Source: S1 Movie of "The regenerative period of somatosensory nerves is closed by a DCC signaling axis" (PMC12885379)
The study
The authors use a laser to cut the centrally-projecting axons of dorsal root ganglion (DRG) neurons in living, anaesthetised zebrafish larvae of different ages. They test whether the axons can grow back into the spinal cord, and what the surrounding glia and DCC signalling do in this.

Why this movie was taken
It is part of a comparison of axon and glial positions after injury at different ages. This animal is Tg(ngn1:GFP);Tg(sox10:nls-Eos), injured at 2 days post fertilization; the central axon of one DRG was cut before filming. Cyan: GFP in DRG neurons and their axons. Magenta: photoconverted Eos in the nuclei of sox10+ cells, including glia around the DRG. The paper identifies the dorsal root entry zone by the dorsal longitudinal fasciculus. Single panel, maximum projection of a 40 µm z stack, one frame every 5 min; the printed clock runs from 00:00:00 to 13:25:00. Open circles added by the authors for 140 timepoints: red, axon growth cone; yellow, dorsal-most glial nucleus around the DRG. Scale bar 10 µm.

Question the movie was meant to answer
After the cut at this age, how do the positions of the axon's growth cone and the dorsal-most glial nucleus change over time, relative to the DRG?

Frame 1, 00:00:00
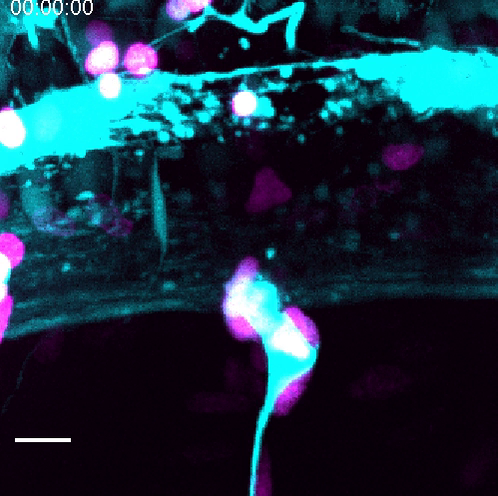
A dorsal root ganglion (DRG) neuron carries touch and other somatosensory information from the body to the spinal cord. Its peripheral axon runs ventrally toward its targets. Its central axon normally climbs to the dorsal root entry zone, crosses into the cord and joins the dorsal longitudinal fasciculus. Sox10+ glia derived from neural crest wrap the ganglion, and the experiment asks whether they move with the axon as it regrows or stay behind, perhaps helping or blocking its re-entry. In normal development, pioneer DRG axons enter the cord before neural crest cells reach the entry zone [PMC6362287].

The ganglion has survived the cut but is disconnected centrally. Its GFP+ cell bodies and peripheral axon are intact, yet no continuous axon spans the roughly 28 µm between its dorsal end and the ventral edge of the lesioned fasciculus, and no clear growth cone has emerged. Several Eos+ glial nuclei hug the ganglion, the dorsal-most one capping its dorsal end, where a new axon would probably emerge.

The fasciculus is damaged too: over the ganglion it is reduced to a thin strand above a gap strewn with GFP+ beads, probably fragments of severed axons. In other work ngn1:GFP also marks Rohon-Beard sensory neurons, so that debris need not all be from the DRG. Fainter sox10+ nuclei lie between ganglion and fasciculus; their identity is uncertain.

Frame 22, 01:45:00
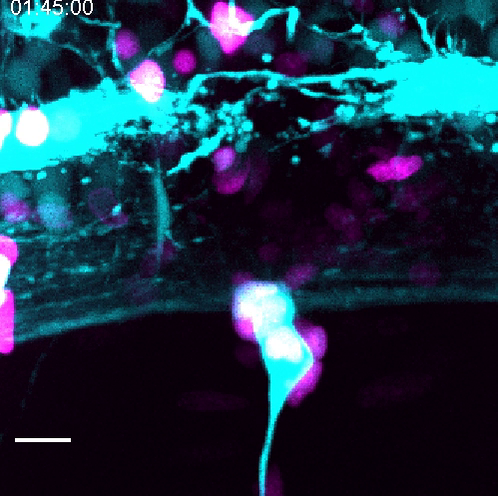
The DRG neurons have not yet begun visible regrowth: the ganglion's dorsal end has become smoother and rounder with no growth cone, and its peripheral axon remains intact. Its glia stay pressed against it. The nucleus that capped the dorsal end now sits nearly flush with the cell bodies, so no glial advance precedes the axon.

The fasciculus responds sooner. Neurites extend from its surviving ends into the damaged gap from about 00:50, and by 01:45 a thick process reaches obliquely ventrally from the debris. It has no link to the ganglion, so it is probably a sprout from another ngn1+ neuron, such as a Rohon-Beard cell.

Sox10+ cells reach the debris sooner still, moving and changing shape within minutes. One nucleus overlies a cluster of GFP+ beads from about 00:10 to 00:25, then is gone while beads remain there, so it visits without visibly clearing them. A compact, round body carrying both signals sinks out of the debris, dims, and ends against a curved nucleus. It may be a dying cell being engulfed; in other work, neural crest cells clear debris, but contact alone does not prove uptake.

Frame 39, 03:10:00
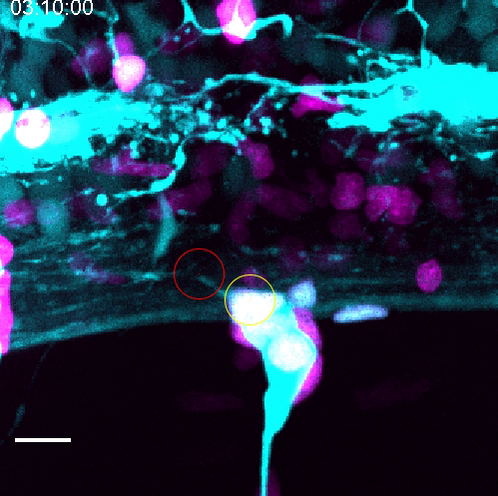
The DRG begins regrowing. By 02:15 a thin process leaves one side of its dorsal end, and by 02:30 its growth cone (red circle) lies about 10 µm from the dorsal-most glial nucleus. It then mostly hovers there through 03:10, still well ventral of the fasciculus. The cone is probably probing for traction or guidance cues, though a pause this short does not show that it is blocked.

The marked glial nucleus stays on the ganglion, so the axon leads. Glial processes could extend farther unseen, because the Eos reporter fills only nuclei.

In the lesion, the area of visible Eos+ nuclei roughly doubles, and they reshape within minutes. These cells have probably moved in, although a change of depth could add to the rise. The GFP+ beads persist in similar numbers, so no clearance shows yet. The separate fasciculus sprout lengthens and bends away without contacting the DRG axon. Two cells with signal in both channels appear beside the ganglion late on; they may carry partly unconverted Eos.

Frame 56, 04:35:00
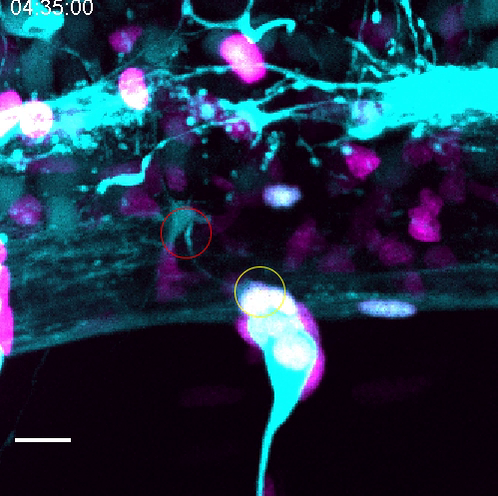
The DRG axon commits to regrowth and turns toward the cord's sensory tract. Its growth cone hovers until about 03:25, then swings dorsally by 03:40 and advances to net about 8 µm by 04:35, with a short pause near 04:00. This suggests it has found traction or a dorsal guidance cue. It now lies against or over a dim, wedge-shaped GFP+ cell, perhaps a substrate, though the projection cannot prove contact. The fasciculus is still roughly 20 µm away.

The dorsal-most glial nucleus shifts only about 2 µm, so its distance to the cone grows from about 10 to 17 µm: the axon again leads its ganglion glia. Other sox10+ cells come closer. Two Eos+ nuclei flank or overlap the cone around 04:10–04:15, and one then remains just ventral, beside the wedge-shaped cell; the cone keeps advancing, so any contact does not stop it. A dual-signal cell beside the ganglion moves rapidly dorsally by 03:25, then more slowly into the lesion; its identity is unknown.

One fasciculus stump sends thick, branching neurites into the gap from about 04:05, narrowing it. GFP+ beads persist, some overlapping sox10+ signal. The oblique sprout pulls back several micrometres after about 03:55, leaving a bead beyond its tip.

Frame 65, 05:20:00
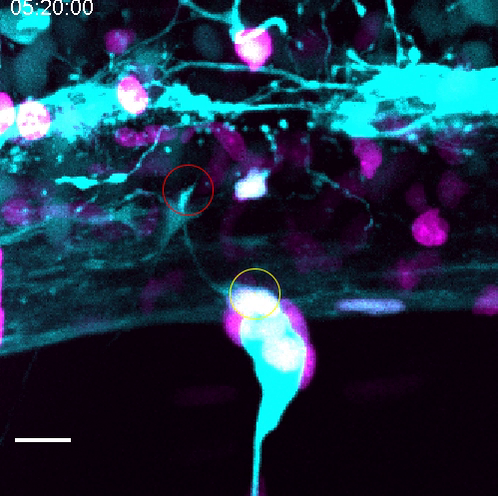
The DRG axon keeps climbing toward the sensory tract, and it does so without its ganglion glia. The growth cone moves about 8 µm dorsally, mostly by 05:00, then more slowly, sharpening into a bright, dorsally pointed tip. A thin shaft now links it clearly to the ganglion. It has reached the upper end of the dim wedge-shaped cell, possibly using it as a track. The marked glial nucleus stays capping the ganglion, so their separation grows from about 17 to 22 µm. Roughly 13 µm remains to the fasciculus. One other sox10+ nucleus stays beside the young shaft until about 05:05, behind the advancing cone, then is no longer seen there.

Fasciculus neurites now nearly bridge the lesion: their thick leading mass reaches the opposite stump by about 05:00, which may restore a target tract. Other thin sprouts extend ventrally, and the oblique one lengthens again.

The dual-signal cell touches a string of GFP+ beads by 04:50, then withdraws by 05:20, leaving beads behind. This looks like probing, without clear engulfment.

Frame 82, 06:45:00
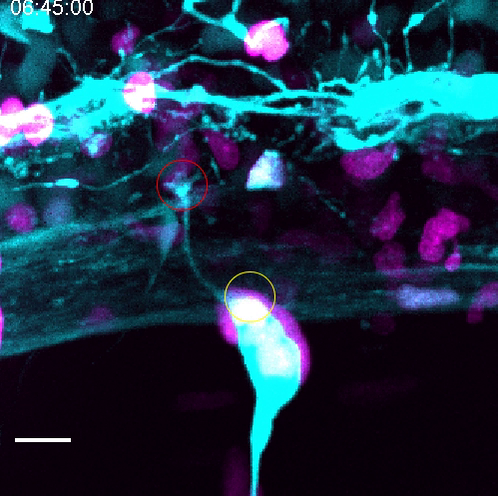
The DRG axon now pauses short of the tract. Its growth cone creeps perhaps 2–3 µm dorsally by 06:30, then gives most of that back, ending about 14 µm from the fasciculus. The pointed tip becomes a short, splayed cone, probably searching for a path or adhesion, though the movie cannot say whether a barrier or a missing cue holds it. The wedge-shaped cell now lies apart from the cone, beside the shaft, so any role as a track was at most temporary.

The marked glial nucleus stays on the ganglion, about 23–24 µm from the cone, so that cell body does not cause the pause. A different sox10+ nucleus stretches ventrally from the fasciculus and overlaps the cone from about 06:30. The pause began earlier, so this cell cannot have started it, but the overlap coincides with the cone's small retreat. Contact could repel or hold the cone, though a projection cannot prove they touch.

The fasciculus restores continuity, its fine bridging neurites thickening into bundles. The oblique sprout keeps extending away, while one ventral sprout breaks into beads by 05:35 and fades, suggesting retraction or degeneration. The dual-signal cell bends into a horseshoe at 05:50, returns dorsally, and meets a bead cluster at 06:15–06:30. That cluster is no longer distinct at its tip by 06:45; uptake is possible but unproven.

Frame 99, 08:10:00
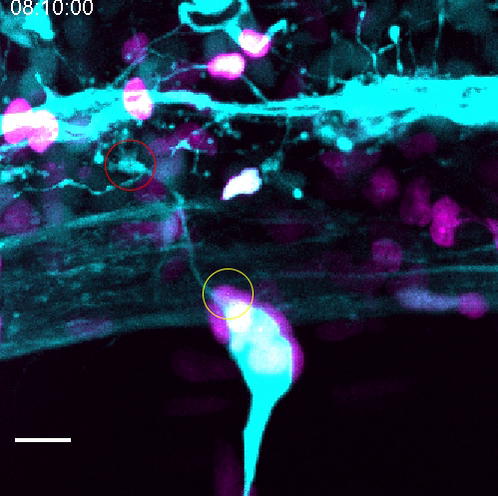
The DRG axon resumes growth, but then turns alongside the sensory tract rather than into it. Its growth cone climbs about 4 µm by 07:40, sending a fine filament dorsally around 07:30, then veers sideways, mostly after 07:55. At 08:10 it is still roughly 10 µm from the fasciculus. It now overlaps the oblique sprout in projection, so it may be following that neurite.

A sox10+ cell is another candidate for the deflection. The nucleus from the lesion stays over the cone until about 07:55, and the overlap ends as the cone veers away. A second Eos+ nucleus lies over the shaft beside the wedge-shaped cell. Neither is the marked ganglion nucleus, which shifts about 4 µm toward the axon's base but barely dorsally; only about 1 µm of this is drift of the whole ganglion. Its separation from the cone grows to about 29 µm, so this nucleus still does not accompany the axon.

The fasciculus bridge consolidates into tighter bundles. Dorsal to it, a dual-signal nucleus compacts at 07:15 and becomes two by 07:30, probably a mitosis. The dual-signal cell in the lesion elongates and shifts away, with a dim GFP+ lobe and bright bead beside it moving roughly in step. This is suggestive of debris handling, without proving uptake.

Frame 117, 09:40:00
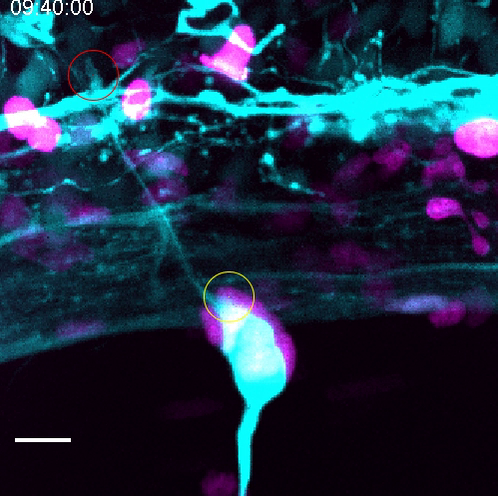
The DRG axon regains the sensory tract after its sideways detour. Its growth cone turns dorsally, reaches the ventral edge of the fasciculus by about 08:40, and advances only about 2 µm until 09:10. It then moves roughly 6 µm by 09:25, ending dorsal of the fasciculus. The slow phase may be where it negotiates the entry zone, but a projection cannot prove it has crossed into the cord. It has left the oblique sprout, so any guidance by it was brief. The shaft straightens between ganglion and tract, consistent with tension on an anchored axon, although surrounding tissue also shifts and could stretch it.

The marked glial nucleus moves under 1 µm. Its separation from the cone grows from about 29 to 46 µm, so the axon arrives without it. Other sox10+ nuclei do lie over the trailing shaft throughout, stacked just ventral of the fasciculus. They may be moving along the new axon or only crossing its path.

The dual-signal cell moves to the axon's side, shrinks to a round body by 08:40, and dims almost completely by 09:25. It may have died, been engulfed or left the stack. The beads that had moved with it stay behind as a beaded strand, weakening the case for uptake.

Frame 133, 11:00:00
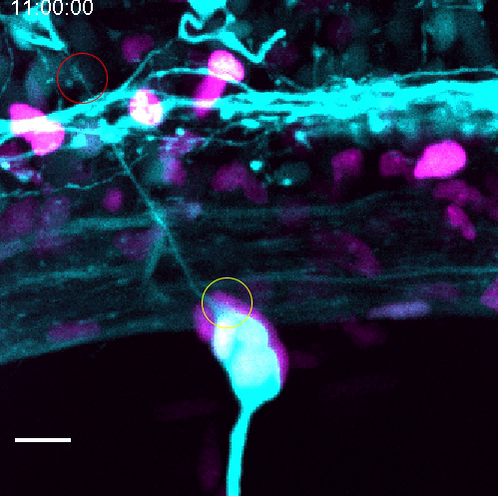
The DRG axon has stopped advancing and holds its position at the sensory tract. Its growth cone wavers a few micrometres dorsal of the fasciculus, gains about 2 µm by 10:45, then gives it back and ends thinner, with fine filaments. The straight shaft persists, so this looks like a stable contact with a probing tip rather than retraction. No branch along the tract can be distinguished, and entry into the cord remains unproven.

The marked glial nucleus stays on the ganglion, both shifting only slightly. Its separation from the cone rises from about 46 to 48 µm, within the cone's own wavering. The sox10+ nuclei that overlay the shaft disperse by about 11:00, so their association with the axon is temporary.

A dual-signal body reappears beside the shaft at 10:30–10:40, where the earlier one faded, and meets an Eos+ nucleus before dimming again. If it is the same cell, movement in depth explains its disappearance better than death.

The fasciculus bridge gathers into closer strands, but its thick part does not advance. A large Eos+ cell moves about 8 µm into the lesion beneath it. The leftover beaded strand shrinks to a few beads, one lying over a dim, round GFP+ cell that could be a phagocyte or a neuron.

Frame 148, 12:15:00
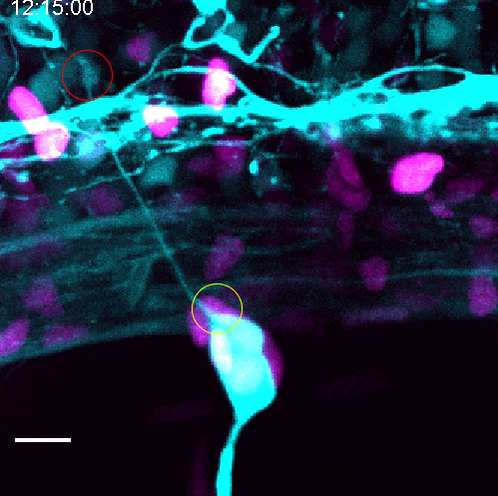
The DRG axon has settled into a hold at the sensory tract. Its growth cone dips slightly by 11:40, blunts, then sharpens into a thin dorsal tip, with a net shift of only about 1 µm. The straight shaft persists, so neither retraction nor clear growth along the tract is seen. The marked glial nucleus shifts about 2 µm with the ganglion, and the gap stays near 48 µm.

Other sox10+ cells keep moving. One elongated Eos+ nucleus descends from beneath the fasciculus by about 11:25 and lingers roughly 10 µm dorsal of the ganglion; it seems to arrive from the lesion, not from the ganglion. Two dim nuclei under the tract bend, converge and stretch toward it by 12:15.

The fasciculus merges loose strands into one thick bundle, which reaches roughly 9 µm farther across the former gap by 11:40, probably by neurites adhering side by side, although one strand separates into a loop. The dim GFP+ cell shifts with its bead and shows a fine process at 12:00, which favours a neuron over a phagocyte.

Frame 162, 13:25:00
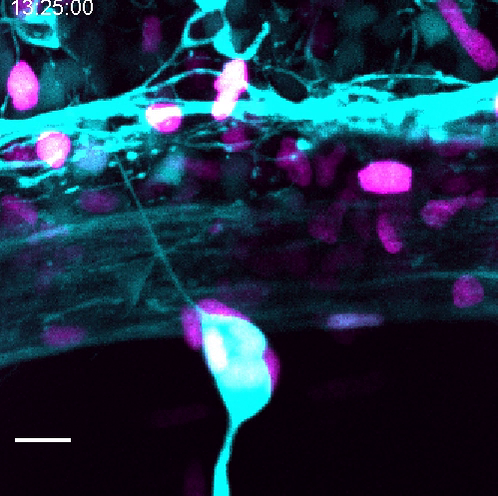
The DRG axon keeps its connection to the sensory tract but draws back its exploratory tip. Its growth cone withdraws about 4 µm by 12:40, slows, then drops again, overlapping the fasciculus by 13:15, about 8 µm ventral of its start. The straight shaft stays visible up to the tract, so this is partial withdrawal; in other work at 3 days, re-extended axons that reached the entry zone retracted all the way to the cell body [PMC6996490]. The axon may be pruning an unsuccessful tip, or turning into the tract, where bright neighbouring axons would hide it. From about 12:45 a fine GFP+ process also leaves the shaft where it crosses the wedge-shaped cell; it could be a collateral or belong to another cell.

The marked glial nucleus stays on the ganglion, so its separation from the cone falls from about 48 to 40 µm through axon withdrawal, not glial advance.

Fine neurites beneath the fasciculus become increasingly beaded, suggesting that surplus sprouts are degenerating. A GFP+ clump separates from the tract's edge and by 13:15 overlies an Eos+ nucleus, then lies at its edge; this is suggestive of debris uptake, but unproven. The Eos+ nucleus lingering dorsal of the ganglion is no longer visible after about 12:50, so it shows no sustained association with the axon.

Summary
A DRG neuron relays body sensation through a central axon that joins the dorsal longitudinal fasciculus. After the cut, the ganglion and its peripheral axon survive, separated by about 28 µm from the ventral edge of a damaged fasciculus. The fasciculus responds first: neurites enter its gap from about 00:50, nearly bridge it by 05:00, and later gather into a thick bundle. The DRG neuron sends out a thin process by 02:15. Its growth cone hovers, climbs from about 03:40, stalls short of the tract from about 05:20 to 06:45, veers sideways near 08:00, and reaches the fasciculus by about 08:40. It passes dorsal of the tract by 09:25 and wavers there, then draws back after 12:15 until it overlaps the fasciculus. A straight shaft still links ganglion and tract at the end. The ganglion's sox10+ glial nuclei stay with the cell bodies. Other sox10+ nuclei move through the lesion; one overlaps the cone from about 06:30 to 07:55, and several overlie the shaft until about 10:45. GFP+ beads decline only slowly. Entry into the cord is not proven.

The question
The movie answers this clearly for these two positions in this animal. The growth cone moves away from the DRG while the dorsal-most glial nucleus stays on it, shifting mainly as the ganglion drifts with nearby tissue. Their separation is about 10 µm at 02:30, 17 at 04:35, 23 at 06:45 and 48 at 11:00. It then falls to about 40 by 13:15 because the axon withdraws. The axon therefore leads, and this glial nucleus neither precedes nor follows it. In normal development too, the pioneer growth cone leads neural crest cells [PMC6362287]. In the paper's matching 3-day movie, by contrast, the marked nucleus lies dorsal of the cone in the sampled frames from 00:45 on. The final frame carries no circles, but the nucleus still caps the ganglion. Nuclear Eos cannot exclude glial processes along the axon, and one animal per age cannot establish an age effect.

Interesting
1. The fasciculus rebuilds before the DRG axon arrives, bridging by about 05:00 against 08:40. A restored tract could supply a target or adhesion. The order is clear, but dependence is a guess. Re-cutting the bridge, or cutting the DRG axon alone, would test it.

2. The regrown shaft is curved at 06:45 but straight at 11:00, and stays straight as the tip withdraws. Its distal end may be anchored and under tension. The straightening is clear; tension is uncertain, because the ganglion, its peripheral axon and nearby ventral nuclei all shift about 7 µm the same way after 04:35, so tissue movement alone could stretch the shaft. Severing the shaft and measuring recoil would test this.

3. A sox10+ nucleus from the lesion overlaps the growth cone for over an hour, and the overlap ends as the cone veers sideways. Contact could deflect or hold the axon. The timing is clear, but contact in depth, cell identity and effect are not. Meanwhile visible Eos+ area in the lesion rises about fivefold by 03:30 and then falls, while beads stay similar in number from 01:30 to 08:00, so the movie does not tie these cells to clearance. Membrane and lysosome reporters, single planes, lineage tracing and selective ablation would test both roles.

